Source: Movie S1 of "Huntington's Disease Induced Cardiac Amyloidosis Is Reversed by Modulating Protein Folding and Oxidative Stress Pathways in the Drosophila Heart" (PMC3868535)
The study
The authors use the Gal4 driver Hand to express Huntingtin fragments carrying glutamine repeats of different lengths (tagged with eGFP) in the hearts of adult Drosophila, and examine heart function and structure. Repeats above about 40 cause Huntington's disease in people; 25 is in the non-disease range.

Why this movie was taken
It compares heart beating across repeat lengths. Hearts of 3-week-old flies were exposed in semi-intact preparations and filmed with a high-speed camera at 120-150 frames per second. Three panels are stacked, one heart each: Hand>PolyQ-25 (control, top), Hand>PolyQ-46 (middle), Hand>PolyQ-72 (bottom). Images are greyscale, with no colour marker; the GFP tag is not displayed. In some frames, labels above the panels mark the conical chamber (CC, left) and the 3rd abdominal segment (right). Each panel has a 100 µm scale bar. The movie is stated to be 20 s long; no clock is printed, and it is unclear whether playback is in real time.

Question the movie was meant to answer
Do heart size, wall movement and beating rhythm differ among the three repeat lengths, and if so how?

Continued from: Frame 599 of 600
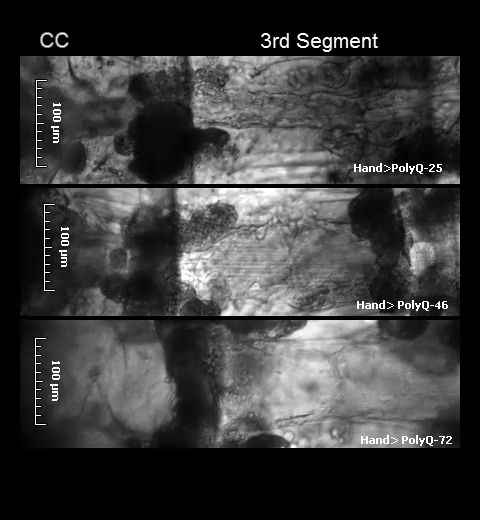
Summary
The fly heart is a muscle tube whose own pacemaker cells drive it. Circular myofibrils squeeze hemolymph out, then the tube relaxes and refills. Times assume real-time playback at 30 frames per second.

The control, PolyQ-25, closed segment 3 from about 65-70 to 36-40 µm about 35 times. Its cycle was almost fixed at 17-19 frames (median 0.59 s), with one early beat at 12 frames, and its chamber and segment 3 moved within about a frame of each other. PolyQ-46 rested somewhat wider, at roughly 75-85 µm, and squeezed to 45-50 µm. It beat 26 times at intervals from 9 to 78 frames (0.3-2.6 s), including an arrest from frame 328 to 402. Its chamber led segment 3 by about two frames in every beat.

PolyQ-72 rested at about 95-105 µm and narrowed to about 70 µm at its best. Its chamber beat 16-55 frames apart. Segment 3 contracted on a different schedule, sometimes alone (frames 189 and 309-347), sometimes in fast runs (frames 80-131 and 585-599), and often not at all after a chamber beat.

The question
Yes, for these three hearts. Resting width rises from about 68 to 80 to 100 µm; the PolyQ-46 value is the least certain because its relaxed lower edge is faint. Fractional narrowing is about 45% in PolyQ-25, about 40-45% in PolyQ-46 and 25-32% in PolyQ-72, less in its fast twitches. Reduced shortening is therefore clear only at 72 repeats.

Rhythm differs clearly. The spread of beat intervals relative to their median is about 0.06 in the control and 0.8 in PolyQ-46. PolyQ-72 is irregular in both regions and uncoordinated between them. One heart per genotype cannot establish a dose effect, although a second PolyQ-72 heart in the paper's Movie S2 also splits: its chamber beats about 29 times while segment 3 beats 7.

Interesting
1. In PolyQ-72 only 6 of 22 chamber beats were followed by segment 3 within four frames, about what chance predicts. Anterior and posterior regions beating at different rates are described as conduction block in fat-fed flies (PMC10130661). Here segment 3 also fires alone, so block plus a local pacemaker is a good guess. Confidence in the mismatch is high, in the cause low. Calcium imaging of both regions, with innexin staining, would test it.

2. When the PolyQ-72 chamber beats alone, the segment 3 walls bulge outward by about 3-7 µm and its crosswise line bows. Hemolymph displaced from the chamber probably stretches the relaxed segment, implying backflow and wasted work. The bulge is fairly secure, the flow inferred. Tracer beads would test it.

3. In PolyQ-46 the chamber leads segment 3 by about 2.2 frames (0.07 s), against about 0.5 in the control, and relaxation runs the same way along the tube. Slower conduction could be an early defect, or the wave may simply start elsewhere than in the control. The order is secure in this heart, the meaning a guess. Wall-motion recordings from many hearts of each genotype would separate these.

